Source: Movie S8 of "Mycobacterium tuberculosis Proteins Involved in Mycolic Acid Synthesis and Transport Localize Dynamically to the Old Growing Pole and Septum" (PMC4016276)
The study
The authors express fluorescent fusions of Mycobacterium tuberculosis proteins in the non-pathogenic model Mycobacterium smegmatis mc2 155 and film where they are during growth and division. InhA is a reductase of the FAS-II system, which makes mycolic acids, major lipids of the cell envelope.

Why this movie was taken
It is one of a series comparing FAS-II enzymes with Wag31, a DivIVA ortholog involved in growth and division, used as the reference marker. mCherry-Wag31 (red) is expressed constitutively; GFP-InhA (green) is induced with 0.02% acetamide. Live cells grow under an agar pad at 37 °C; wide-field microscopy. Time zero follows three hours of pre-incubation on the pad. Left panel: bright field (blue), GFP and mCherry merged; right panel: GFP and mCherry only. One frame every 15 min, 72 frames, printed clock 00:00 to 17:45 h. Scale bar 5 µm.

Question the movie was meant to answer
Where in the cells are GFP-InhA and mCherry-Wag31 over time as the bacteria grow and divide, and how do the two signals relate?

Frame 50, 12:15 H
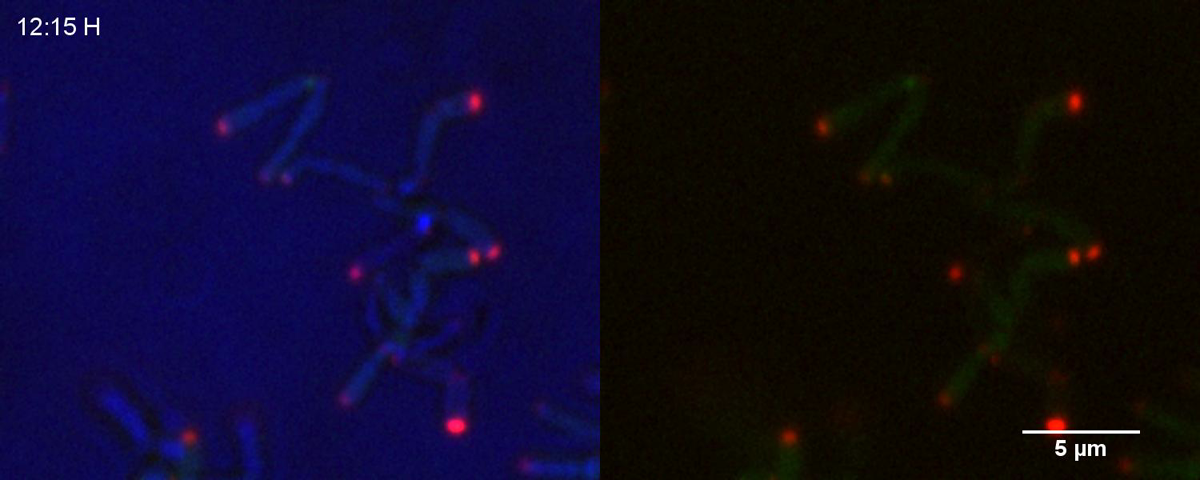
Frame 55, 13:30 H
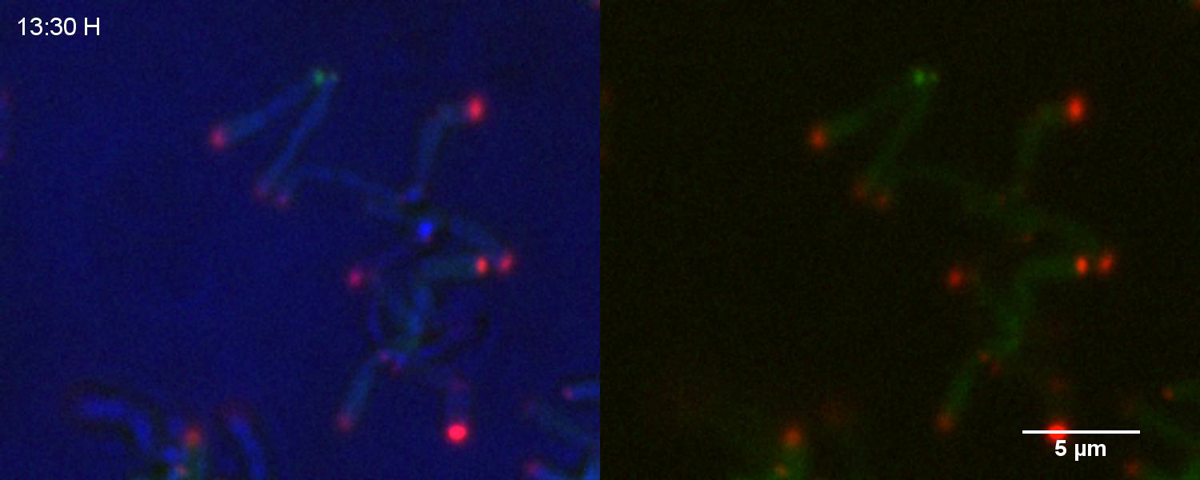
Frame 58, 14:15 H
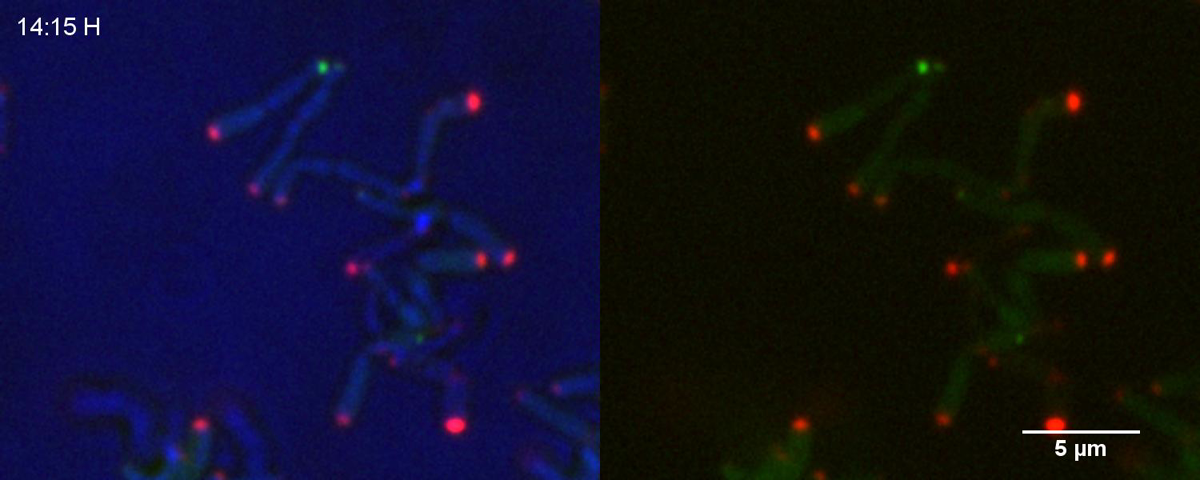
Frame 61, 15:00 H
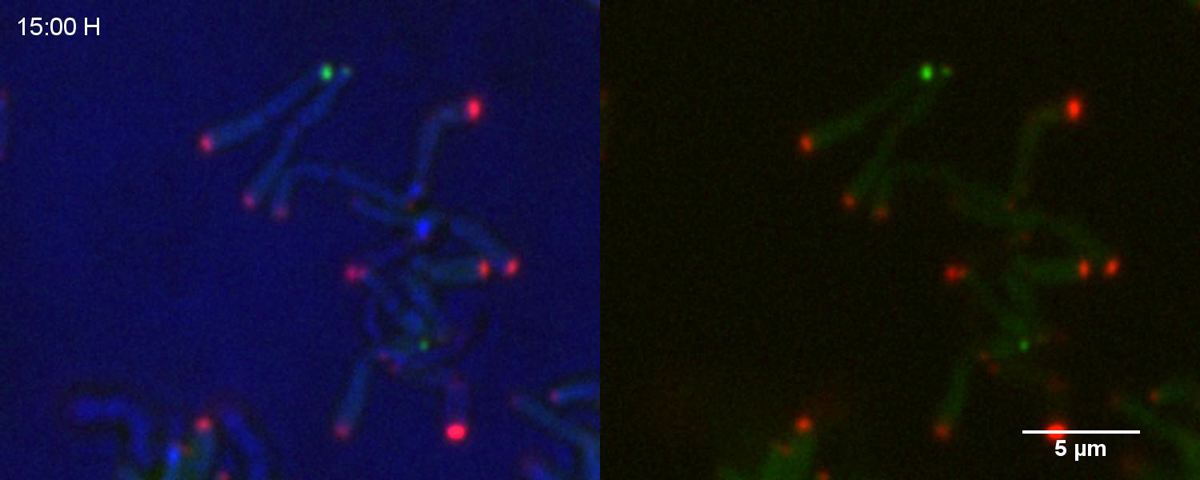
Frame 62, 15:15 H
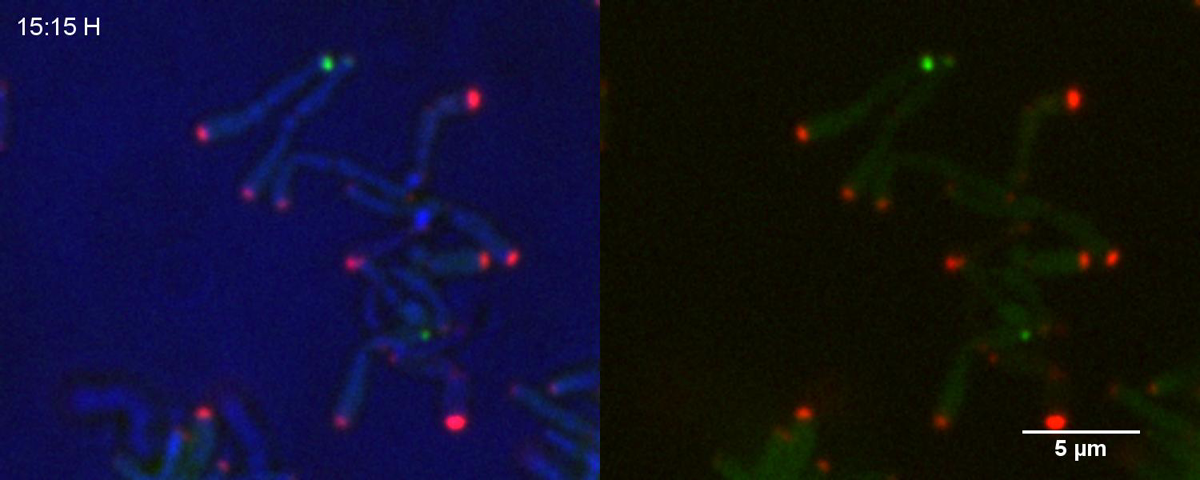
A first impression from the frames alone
A GFP-InhA focus builds at a bend before separation, becomes two, and each focus stays with one young tip. Frames: a compact GFP-InhA spot emerges at the bend by 11:30, strengthens while the bend sharpens, is resolved as two by 13:30, and the two then travel with separate tips. The brighter spot still gains signal after the split while nearby cytoplasm does not. Established: InhA is a soluble FAS-II reductase, and mycobacteria build envelope at septa and poles. Inference: FAS-II enzyme may be held at a nascent division site and inherited as a polar pool, giving young poles local mycolic acid supply before much Wag31 arrives. An inherited aggregate of the induced fusion would look alike.

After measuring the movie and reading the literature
InhA spots appear at two newborn poles
At one division site in growing mycobacteria, a tagged mycolic-acid enzyme forms a bright spot beside one newborn cell tip and, about two hours later, a weaker one at the sister tip; the source paper already describes spots at septa and new tips, and whether these are working enzyme or a build-up of the tagged protein is untested.

What cannot be tested comes first: the movie has no membrane dye, FRAP, chaperone marker or lipid probe. It therefore cannot say whether the spots are working FAS-II or accumulated fusion, nor whether they supply mycolic acid locally.

What is seen concerns one septum. A GFP-InhA spot appears at the bend of the long upper cell from frame 47. Against cytoplasm in the same frame it rises from 1.2 to 8-10 fold while the cytoplasm stays low; late pixels saturate, so this is a minimum. Gain and focus changes do not explain it.

The first reader's order needs correcting. A faint Wag31 dot marks this site three and a half hours earlier and is seen as two in four of the five frames 45-49. Green starts at one side; the second spot is resolved two hours later at the sister tip. Fitted flux of the first spot keeps rising, 14092, 13013, 15179, 18132 over frames 54-57, while the second grows. The small fall in defocused frame 55 goes against me, and 0.6 um spacing is near the resolution limit. Separate collection by each new pole is thus a modest favourite (about 55%) over division of one focus (about 35%).

Spots at junctions and young poles that brighten recur in three of three other reductase movies opened, by eye. The paper reports this for MabA, draws the splitting and states the same for InhA, arguing against inclusion bodies. The core finding is in print.

One narrower point differs. The text says most GFP foci here join the brighter Wag31 foci. In 20 focus-frames from five tracks, none lay on the brighter half of red foci, against 25 of 47 in GFP-MabA movie S7. But 15 of 20 had some red above noise. Subtracting an assumed 12% green bleed-through leaves 2 of 20 (29 of 47 in S7), and that figure has no independent control, so I do not claim that Wag31 is absent. A rank-correlation census found no relation either way. Figure 4's static counts give 94% co-localization for InhA; this one field may be unrepresentative.

The spots travel with the tips, and the cell half behind the bright one lengthened 3.47 to 4.02 um in 1.75 h, one cell. The fusion is active in cells, which does not show that the spot is. Late, one-way brightening of an induced eGFP fusion leaves accumulation slightly favoured (inference). Native-level tagging, FRAP, a chaperone marker and many septa would decide.

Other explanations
1. One focus splits at division (paper's reading for MabA), about 35%. For: A and B start 0.6 um apart; f55 A loses 1079 and B gains 2394; weak signal at B before f55. Against: red double first, A not lower by f56, unequal sizes.
2. Inherited passive aggregate. For: persistence, one-sidedness. Against: a second focus arises at the sister pole and mid-cell placement recurs at the next bend. Not excluded.
3. Gain, focus or overlap artefact, under 5%. Gain does vary, but the within-frame ratio rises 6-8 fold.
4. Red bleeding into green: unlikely; the brightest red poles carry local green of 5-20. Green bleeding into red is real or possible at about 12% and limits every statement on Wag31 under the spots.
5. GFP-InhA displaces Wag31: untested; Wag31 was faint at this septum before green.

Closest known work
PMC4016276 (opened; nearest, the source): same foci at septum, two after division, new poles, shown for MabA and stated for InhA. Left as new: for one InhA septum, the sequential, unequal timing and Wag31 preceding it; and that S8's discrete foci are not at the brighter Wag31 poles (0 of 20 focus-frames).
PMC9118679 (passages opened): EccA3-GFP in M. smegmatis, 52 of 73 cells old pole, 9 new pole, new polar foci after division; different protein.
PMC5784251 (passages opened): membrane-domain marker GlfT2 sits subpolar to peptidoglycan synthesis; InhA not found in those passages.
PMC9014085 (passages opened): FAS-II partner MSMEG_5634-GFP relatively polar; cites the source for FAS-II location.
PMC9878328, PMC10148836: search abstracts only.

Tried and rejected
First script failed on a missing module. Automatic tracking lost B at f68-72 and A at f72; peak lists used instead. Spearman census (rho 0.04-0.10, p 0.56 or more) gave no anti-correlation and included the scale bar, so no claim rests on it. The fixed red limit was unfair across movies (noise 1.4 in S8, 3.5 in S7) and was replaced by noise-scaled and rank counts, which weakened the 'Wag31-free' claim. With the fixed limit S7 gave 5 of 8 (f60), 12 of 15 (f80), 14 of 17 (f90). In S6 the detector counts cytoplasmic texture. Early two-Gaussian fits (f47-48, 50) are broad and not trusted.

